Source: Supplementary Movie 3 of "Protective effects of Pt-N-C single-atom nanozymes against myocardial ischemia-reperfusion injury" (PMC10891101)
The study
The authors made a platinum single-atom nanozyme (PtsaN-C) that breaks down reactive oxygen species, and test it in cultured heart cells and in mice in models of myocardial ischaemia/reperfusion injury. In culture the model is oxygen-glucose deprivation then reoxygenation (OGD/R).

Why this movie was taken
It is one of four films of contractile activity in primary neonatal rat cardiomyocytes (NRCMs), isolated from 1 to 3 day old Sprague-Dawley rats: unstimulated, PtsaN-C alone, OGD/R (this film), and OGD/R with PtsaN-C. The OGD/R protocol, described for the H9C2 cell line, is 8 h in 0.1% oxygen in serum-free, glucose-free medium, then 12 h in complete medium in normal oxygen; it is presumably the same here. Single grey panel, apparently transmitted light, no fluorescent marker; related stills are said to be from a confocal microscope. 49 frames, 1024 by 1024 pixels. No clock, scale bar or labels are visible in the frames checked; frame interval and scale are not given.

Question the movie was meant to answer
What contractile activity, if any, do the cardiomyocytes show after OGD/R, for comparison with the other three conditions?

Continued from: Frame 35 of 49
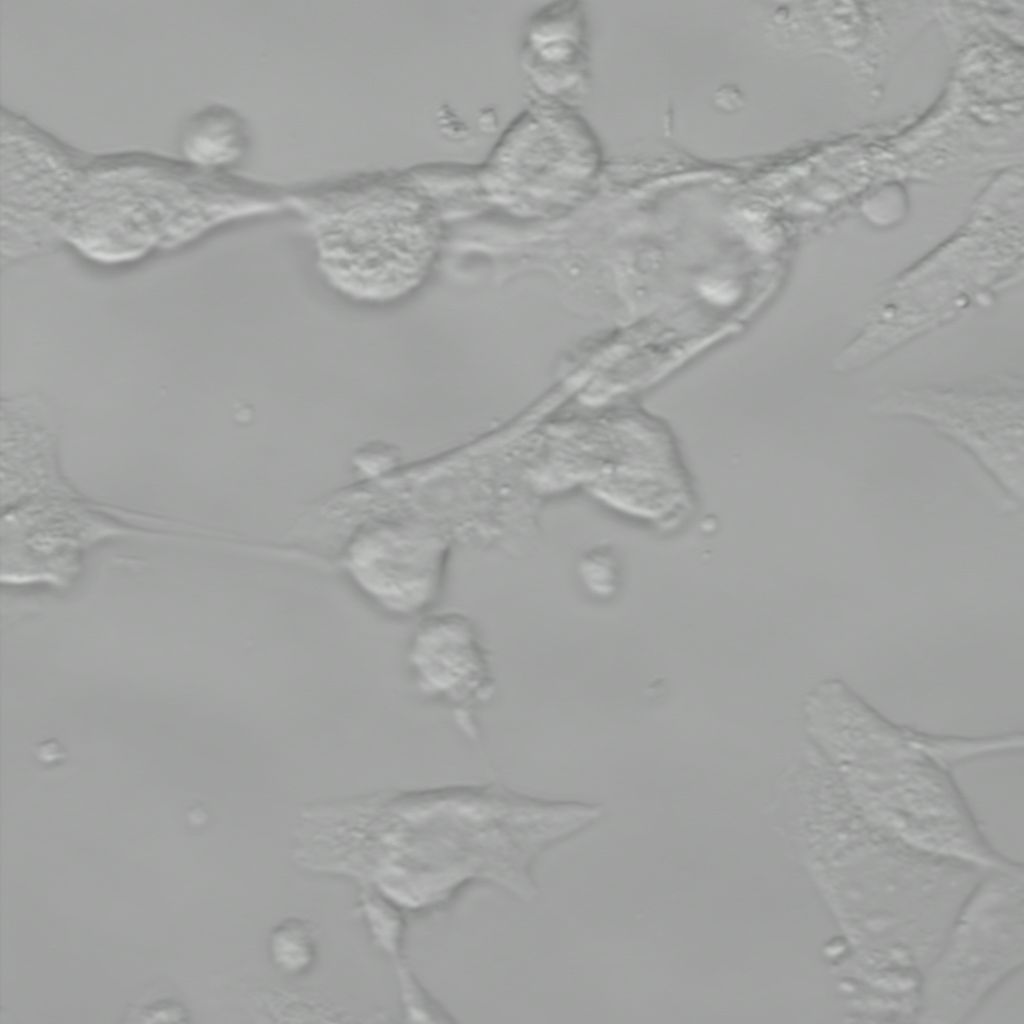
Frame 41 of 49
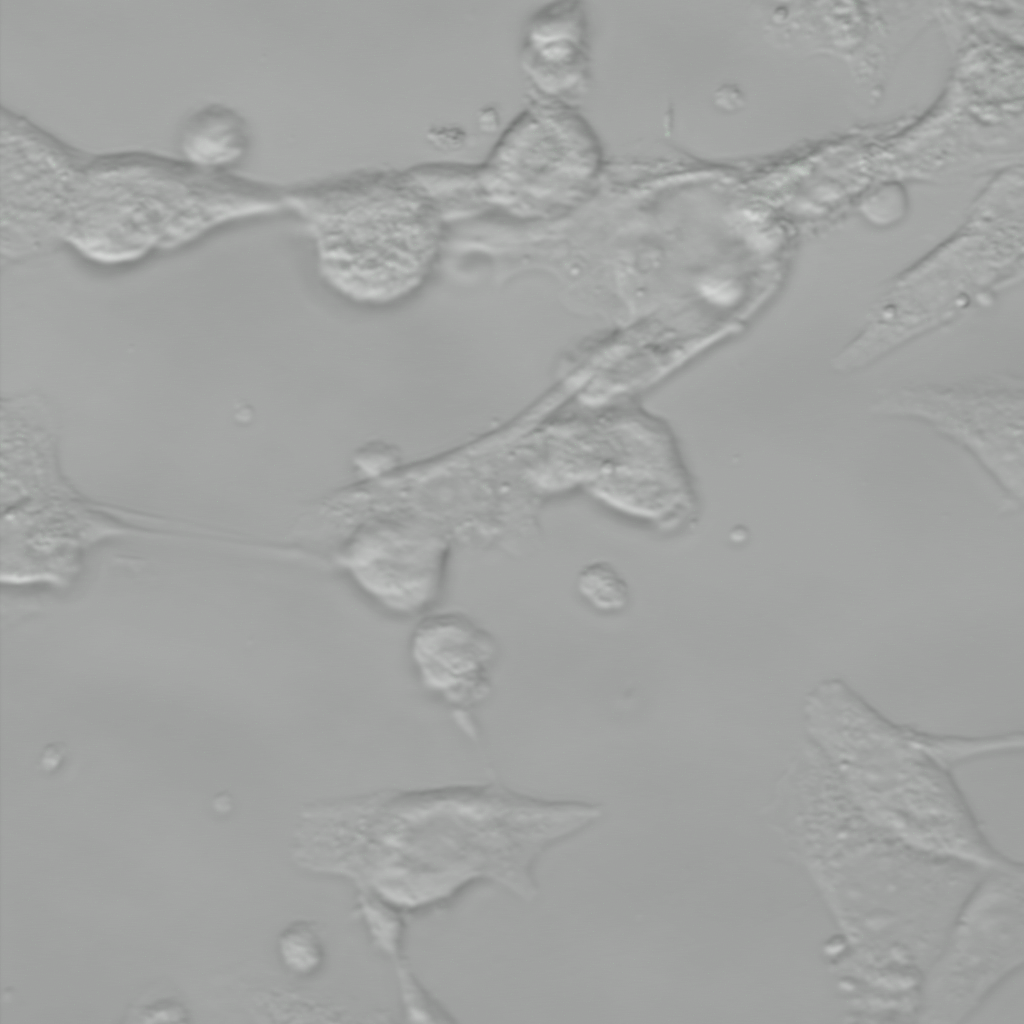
Weak contractions continue in more than one place. In frame 36 the large rounded cell and the links on either side of it dip slightly together for one frame. In the same frame the upper edge of the spiky flat cell draws inward, and the tailed cell, whose tail runs on as a fine thread to that edge, is tugged toward it. The spiky cell's beat therefore pulls mechanically on its neighbour. A fainter twitch of the spiky cell's process follows in frame 39. The spindle-shaped cell does not repeat its large pull and keeps the small offset left by it, so that strong event stays a single one. The rhythm cannot be read, because a brief twitch is seen only where the scan happens to be. Impaired calcium handling or low ATP after OGD/R could limit the size of these beats, but neither is measured.

The tailed cell goes on blebbing. Its granular body fills out and broadens, its lower side near the tail becomes more lobed, and in the last steps a pale, smooth bulge rises on its flank, while the tail stays anchored. A new bleb at a different site suggests cortical weakness that shifts around the cell, in keeping with stress but not proof of death.

The small sphere near the wedge-shaped cell drifts clear of its tip, as a free particle would.

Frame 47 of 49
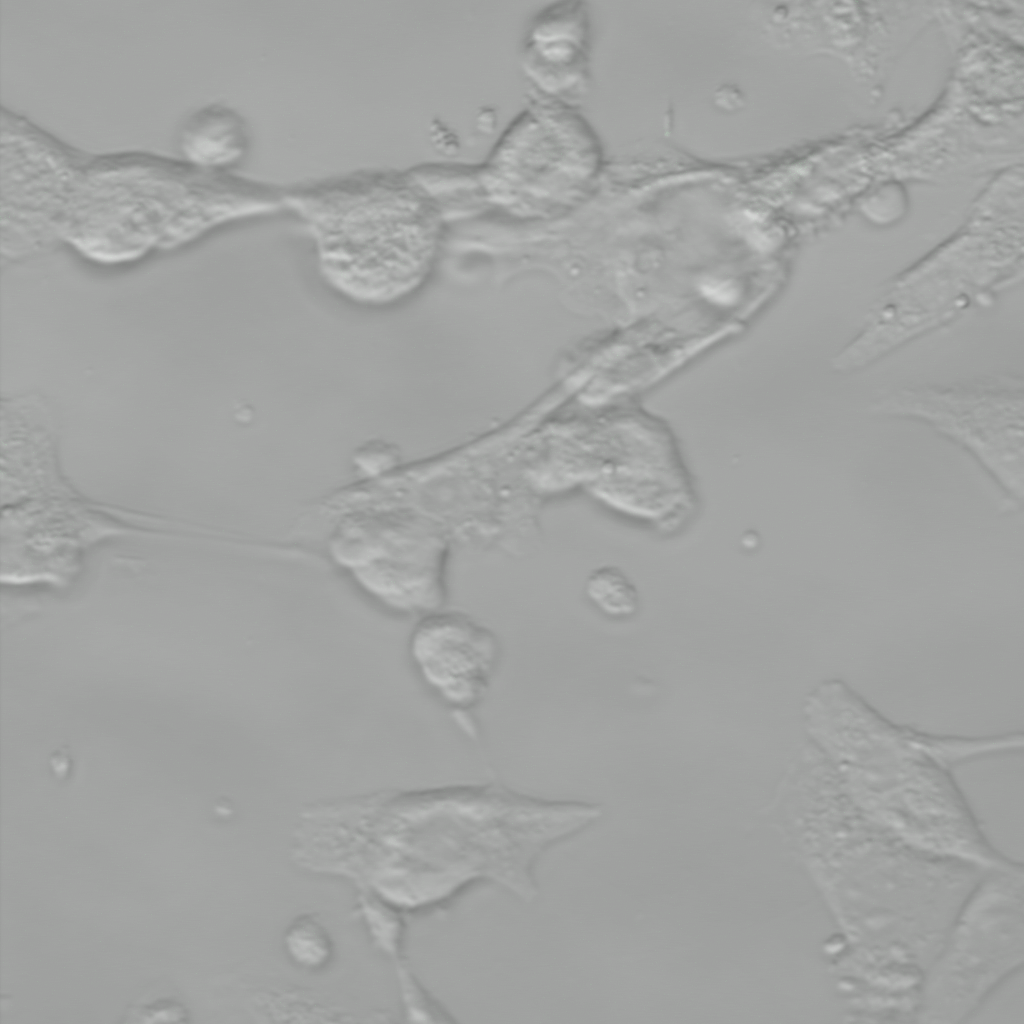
The spiky flat cell contracts again, more strongly than before. In frame 42 its lower margin and the root of its process draw in by slightly over 1% of the cell's length and are released by the next frame. In frame 43 the lower edge of the large rounded cell dips and returns, and in frame 44 the upper edge of the spiky cell moves inward and tugs the tailed cell through its fine thread. Each movement lasts one frame and appears in the strip being scanned, which fits brief, repeated twitches; whether the two cells share a rhythm cannot be told. The spindle-shaped cell stays relaxed.

The rounded cell that anchors the long thin strand blebs at a new site. Its corner where the strand meets the body is pointed at first, then from about halfway through the interval a smooth lobe swells out there and keeps enlarging without recoil, and a smaller one forms at its lower corner. The cell at the strand's far end does not move, so a contraction along the strand is unlikely. More likely, pressure is pushing membrane out where the cortex has weakened, perhaps through calcium or oxidative stress, though neither is measured.

The tailed cell keeps its pale flank bulge while its lower lobes draw together toward the fixed tail, as in continued cortical remodelling.

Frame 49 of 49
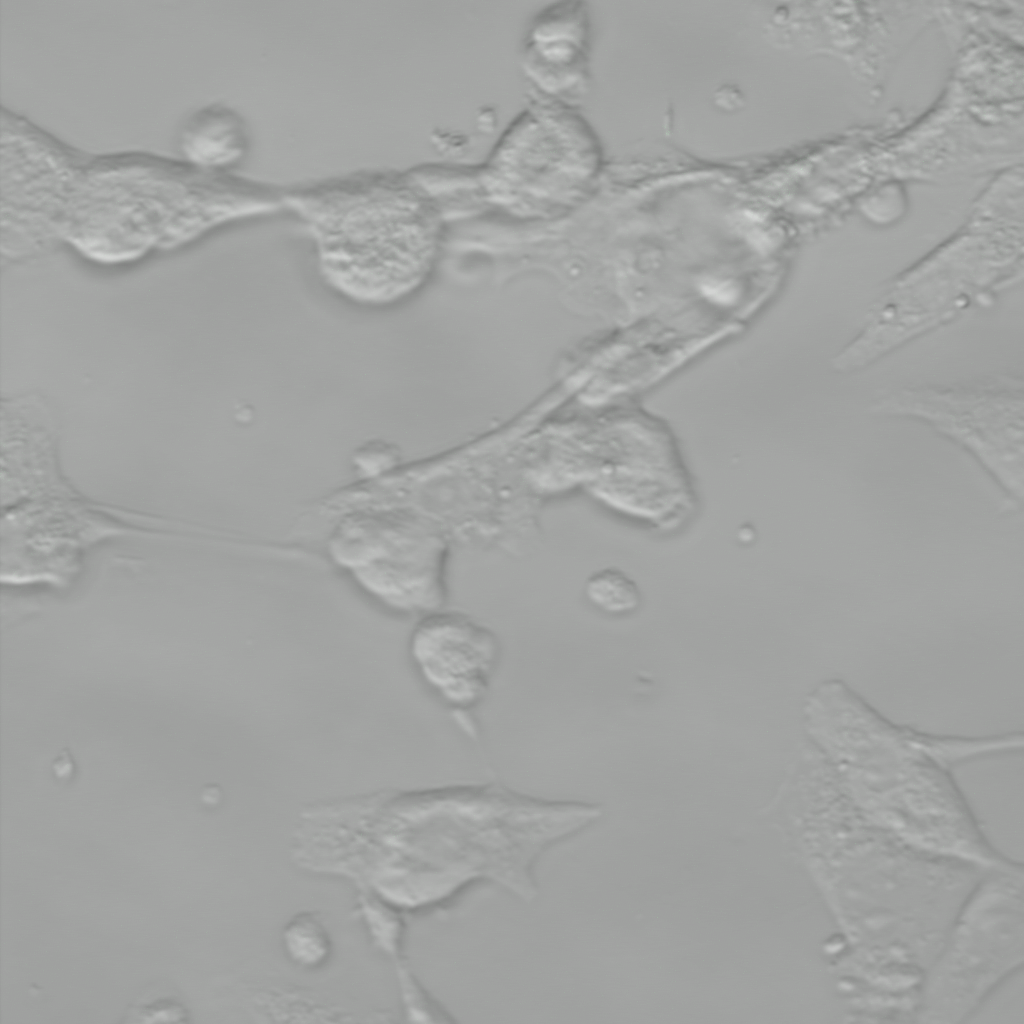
The cardiomyocytes end the film without another visible twitch. The spindle-shaped cell stays relaxed, and no strand shortens or bows. The rounded cell at the end of the long thin strand keeps its new lobe without clear further swelling, and the tailed cell keeps its lobed lower side and anchor, so neither bleb is visibly withdrawn over these two steps. The particle near the wedge-shaped cell drifts with other loose bodies, consistent with its being free.

Across the film, contraction survives OGD/R but is mostly small and local. The chain holding the spindle-shaped cell gave one strong pull, the spiky flat cell gave two clear contractions and several slighter ones, and the large rounded cell gave repeated faint twitches, all reversing within about one frame and probably driven by calcium and sarcomeres. Much of the rest stayed still, and blebbing suggests cortical stress. No beat rate follows without a frame interval, and the row-by-row scan misses twitches, so a regular rhythm is neither shown nor excluded. Whether OGD/R caused the weakness, and whether PtsaN-C relieves it, needs the companion films.

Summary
Neonatal cardiomyocytes contract when depolarisation triggers calcium release and sarcomeres shorten; recovery requires calcium removal and ATP. After OGD/R, some cells still twitch, briefly and mostly weakly. The large rounded cell shifted by 1% of its diameter or less in frames 6, 16, 20, 36 and 43, and doubtfully in 28. In frame 33 the spindle-shaped cell and its outer neighbour jumped outward by 3 to 4% of the spindle cell's length, stretching the rounded cell's shoulder; most of this had returned by frame 34, leaving a small offset that lasted to the end. The spiky flat cell contracted clearly in 35 and 42 and slightly in 33, 36, 39 and 44, tugging the tailed cell through a fine thread. No twitch was seen in most other cells.

Slow surface remodelling ran alongside. The tailed cell kept its anchor while raising a pale cap by frame 29 and a flank bulge by 41. The rounded cell on the long thin strand lost a lower bulge by about frame 23 and grew new lobes from about frame 44.

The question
The movie shows reduced-looking but real contractile activity: one strong pull, two clear contractions and several faint ones, in at least two separate groups of cells. Each reverses within about one frame and often fills only a band of rows, so the image is evidently scanned row by row and a twitch is caught only where the scan is at that moment. Many beats are therefore missed, and neither beat rate nor synchrony can be read. The pull in frame 33 spans roughly 150 of 1024 rows; calcium transients in healthy neonatal rat cells last about 0.3 s to 30% recovery (PMC5943481), so a frame probably takes a few seconds. The companion films show the same banded twitches; in the unstimulated one the largest spread over much more of the field. Fields, cell density and film length differ, so one film each cannot establish the effect of OGD/R or a rescue by PtsaN-C. The cell types are unmarked, and cells that never moved may be fibroblasts.

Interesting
1. The spiky cell showed no detectable twitch through frame 32, then several between 33 and 44. This could mean intermittent firing, such as bursts from unstable calcium handling, or chance in a slow scan; confidence is low. Fast calcium imaging with motion tracking would separate them.

2. Pulls passed along contacts: from the spindle cell's side to the rounded cell and beyond, and from the spiky cell to the tailed cell. I am fairly sure of the mechanical link, but not of electrical coupling. Dual-cell voltage imaging with a gap-junction blocker would test it.

3. The chain did not return fully after its strong pull. An adhesion may have slipped, or residual calcium may have kept some tension. Traction force imaging and a calcium reporter would tell these apart.

4. Blebs changed site on two cells, and one earlier bulge smoothed away, so cortical weakness may shift while some repair continues. I am fairly sure of the reshaping, less of its cause. Actin and membrane reporters, ROCK or myosin inhibition, and annexin V with propidium iodide would separate repair from death.

5. A small sphere drifted up to the wedge-shaped cell's tip, touched it by about frame 15 and later drifted away. This is transient contact by a particle and gives no evidence of shedding.

